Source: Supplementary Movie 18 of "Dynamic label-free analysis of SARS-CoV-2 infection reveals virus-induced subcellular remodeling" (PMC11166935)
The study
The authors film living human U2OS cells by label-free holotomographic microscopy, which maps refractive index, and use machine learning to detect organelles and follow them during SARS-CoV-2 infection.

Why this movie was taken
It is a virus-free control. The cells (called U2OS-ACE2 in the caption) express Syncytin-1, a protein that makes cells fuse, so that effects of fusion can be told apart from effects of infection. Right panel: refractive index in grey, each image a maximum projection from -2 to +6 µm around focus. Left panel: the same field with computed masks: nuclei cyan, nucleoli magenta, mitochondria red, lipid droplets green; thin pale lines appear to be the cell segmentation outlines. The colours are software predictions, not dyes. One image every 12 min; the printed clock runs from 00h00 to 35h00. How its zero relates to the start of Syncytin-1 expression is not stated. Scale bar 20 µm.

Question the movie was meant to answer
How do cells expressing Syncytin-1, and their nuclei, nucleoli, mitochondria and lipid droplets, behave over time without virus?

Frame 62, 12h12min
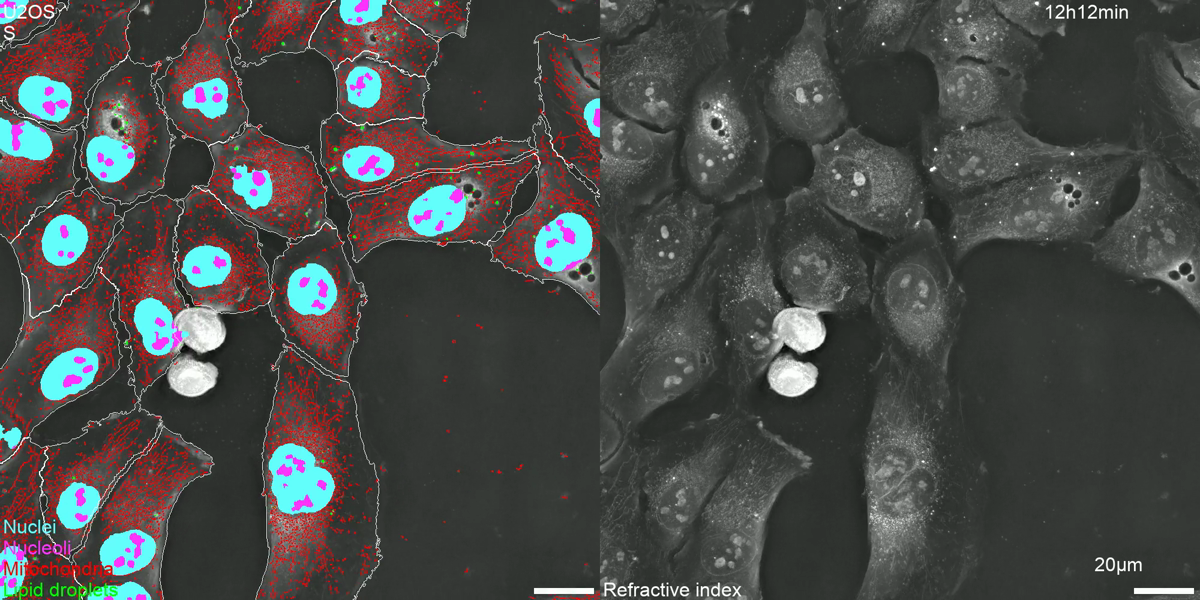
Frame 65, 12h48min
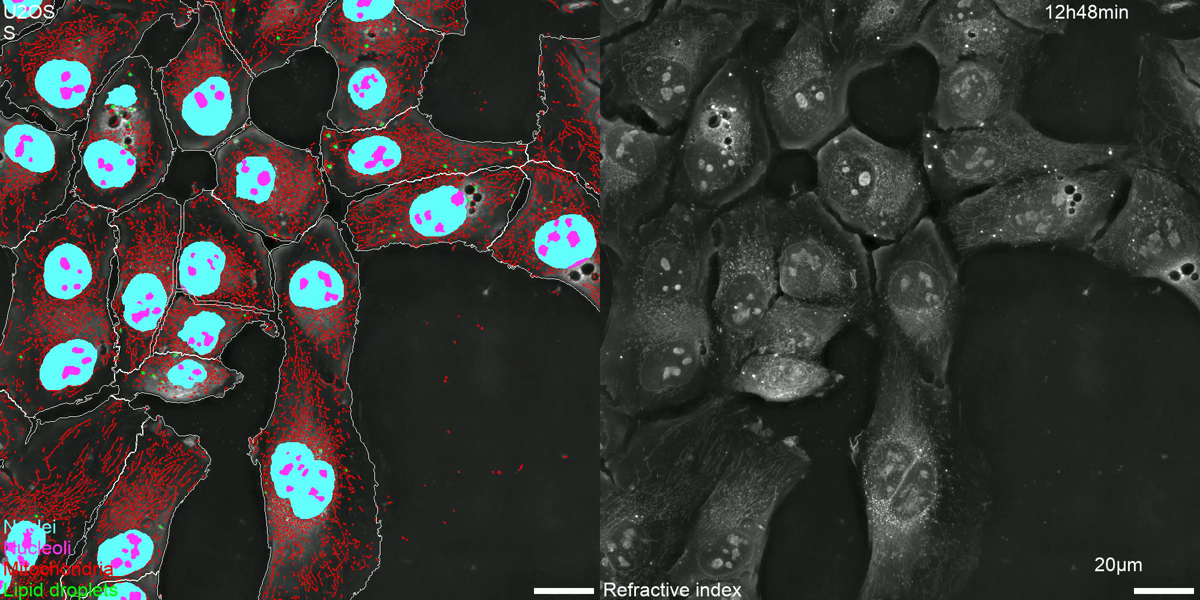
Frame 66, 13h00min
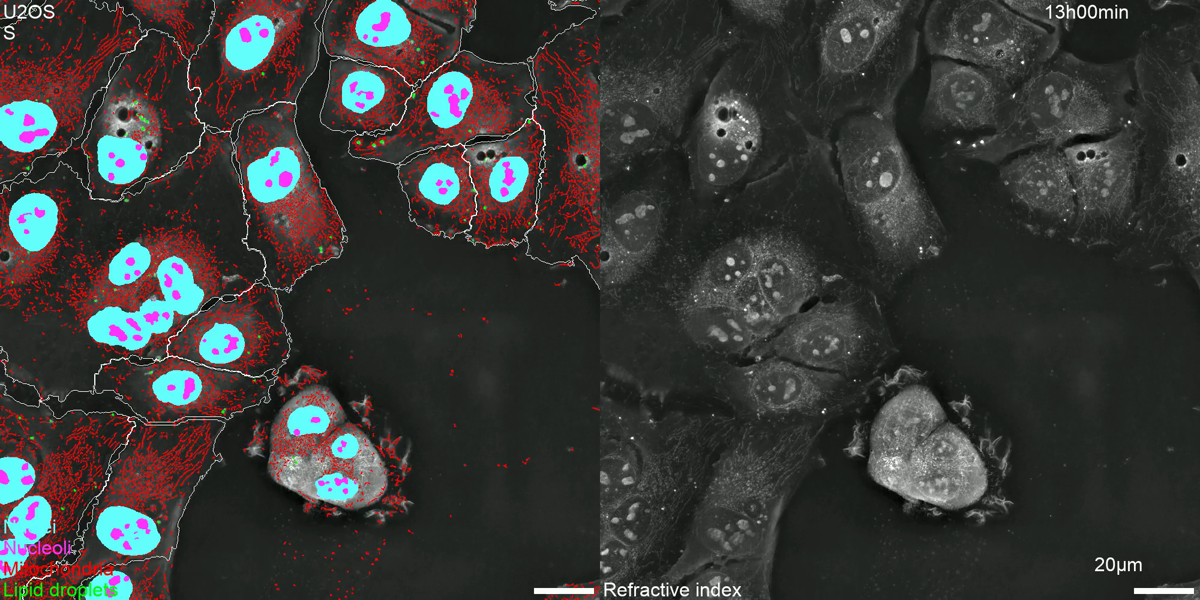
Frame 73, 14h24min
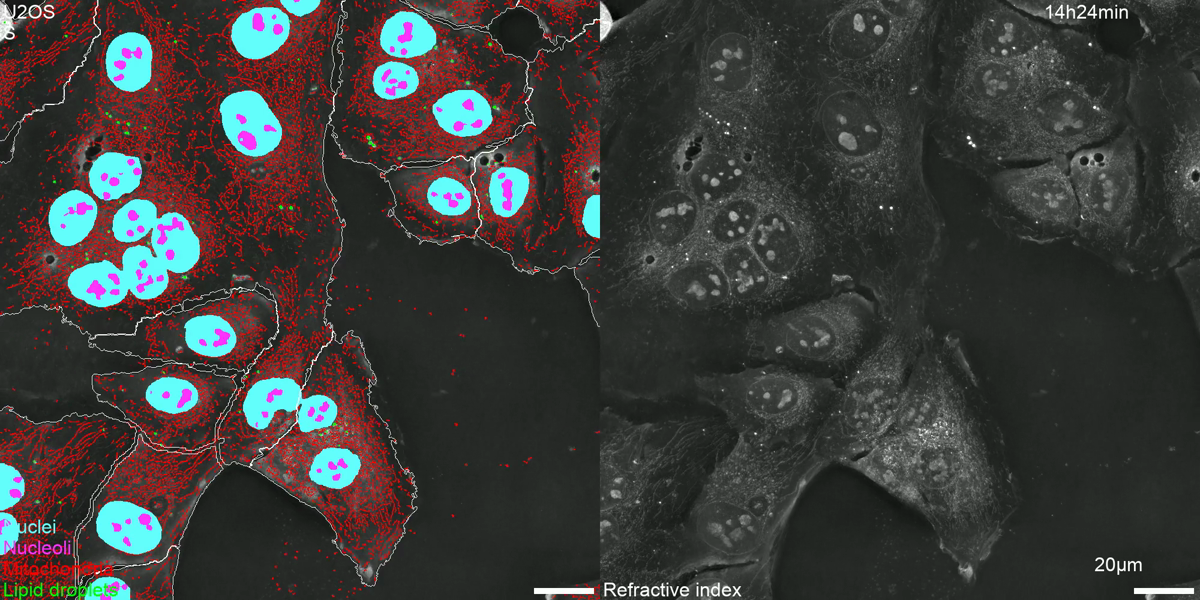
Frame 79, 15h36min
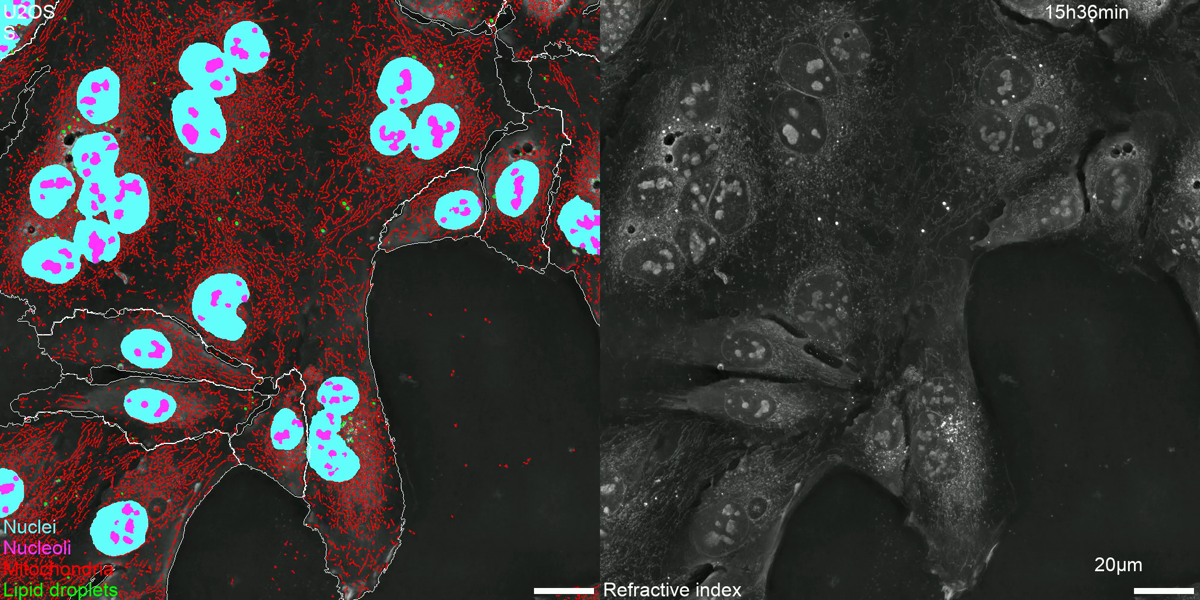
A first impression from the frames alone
A newly fused binucleate cell apparently divides into three unequal cells. Seen: the two nuclei share one elongated cell by 12h12-12h48. After the jump at 13h00 a dense lobed mass with small nuclei and curled retraction remnants lies there. It resolves into three cells by about 15h00: one with a single large nucleus and many nucleoli, one multinucleate and one small. Established: fused cells carry extra centrosomes, which can give multipolar spindles. Inference: fusion alone can lead to mitosis that redistributes genomes unequally, and the large nucleus may hold chromosomes from both partners. The mitosis itself is hidden by the gap, and the link between the fused pair and the dense mass rests on position.

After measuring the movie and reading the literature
Fused cell likely divides into three unequal cells
In one case in a virus-free culture made to fuse, a just-fused cell appears to have divided during an unrecorded pause into three cells holding four nuclei of unequal size; the division was not filmed, and multipolar division of fused cells is already known.

The division itself was not recorded, and this is one event. With that said, the sequence around it is clear.

Two cells at the edge of the empty area fuse between frames 55 and 58: their cleft closes and their nuclei press together. They are flat and binucleate at 12h48. The next image, labelled 13h00, is the worst-matching step in all three Syncytin-1 movies, and the mismatch corresponds to about one to three hours, not 12 minutes. A dense, furrowed body now lies where the pair had been, larger than any other dividing cell in this movie. Within two hours it flattens and clefts divide it into three cells: one with a single large nucleus, one with two nuclei, one small. There are four nuclei.

The first reader missed a third cell that touched the pair before the jump and cannot be matched afterwards. It may have fused too, so 'binucleate' is uncertain. I tested this with nuclear area. Hand outlines favour three contributing nuclei (products 1.27 times the three, 1.9 times the pair); software masks do not (0.97 and about 1.4); recorded two-way divisions range from about 1.1 to 1.6. The test is inconclusive, and the size of the largest nucleus also depends on the hand outline.

The best explanation is a shared mitosis, probably multipolar, with incomplete cytokinesis: there are more nuclei than before, they begin small with many nucleoli, and cleavage follows. The main rival is that only the neighbour divided and the pair stayed intact. The masks are compatible with it; the wide separation and small starting size of the two paired nuclei, and the single dense body, count against it.

A search for a second case failed. Roughly 25 divisions in the three Syncytin-1 movies and about 16 in two uninfected movies were two-way, and no other visibly fused cell entered mitosis. So the event is unusual here, but one event gives no rate and does not show that fusion caused it. Spindle polarity, chromosome content and extra centrosomes are untested.

The paper does not mention it in the passages searched; Fig. 1 appears to show the product cells without comment, and Figs 3, 4 and 6 carry no division readout. Multipolar division of fused cancer cells is established by live imaging (PMC6721694). What remains is one probable Syncytin-1 example, and the practical note that the printed clock hides a pause in 3 of 3 Syncytin-1 movies. Labelled chromatin and centrosomes, filmed without a break, would settle it.

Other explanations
1. The pair stayed intact and only E divided (15%). For: two nuclei lie seam to seam in one product cell as the pair did; by mask N2+N3 (3345 px) is close to the pair (merged mask 3492 px at f65), and N1+N4 (about 2820 px) over E (2060) is about 1.37, within the control range. Against: by hand outline N1 (3067 px) would exceed its own mother; N2 and N3 start small and apart, with many nucleoli; all share one dense body.
2. A stressed syncytium rounded and split without mitosis (5%). Against: more nuclei after than before, even counting E.
3. The mass came from other cells (5%). For: the jump. Against: other cells can be matched by eye; only the pair and E vanish.
4. Two or three bipolar spindles in one cytoplasm, with regrouping (about 35% within the mitosis explanation). Not separable without seeing spindles.
5. Spontaneous multipolar mitosis unrelated to fusion. 0 seen among about 40 recorded divisions of unfused cells; with a single fused event, causation stays untested.

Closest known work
PMC6721694 (opened, passages): long live imaging of MGC-803 and MCF-7; polyploid cells made by cell fusion divide multipolarly more often than bipolarly; it cites that 97% of binuclear HeLa cells form tri- or tetrapolar spindles giving three or four daughters. Same: a fused cancer cell dividing into more than two. Different: heat stress, other lines, division directly observed. Left as new: only one probable, unfilmed example with Syncytin-1 in U2OS.
PMC7084716 (abstract only): fused cells undergo ploidy reduction with random segregation.
PMC2289843 (abstract only): near-random segregation in multipolar cancer mitoses.
PMC11287020 (abstract only): tetraploid cells divide multipolarly or with clustered centrosomes, depending on line.
Searches in checks showed no Syncytin-1 example.

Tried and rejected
Dry mass before and after: not measurable, since the pair runs out of frame and images are maximum projections. Nuclear area as evidence for E joining: hand outlines favour it, software masks do not, so it was dropped as decisive. My first report quoted only the two control divisions near 1.1 and left out a third near 1.4-1.6; corrected. A first control detector picked spindle-shaped cells and was replaced. Search for a second fused-cell mitosis: none.

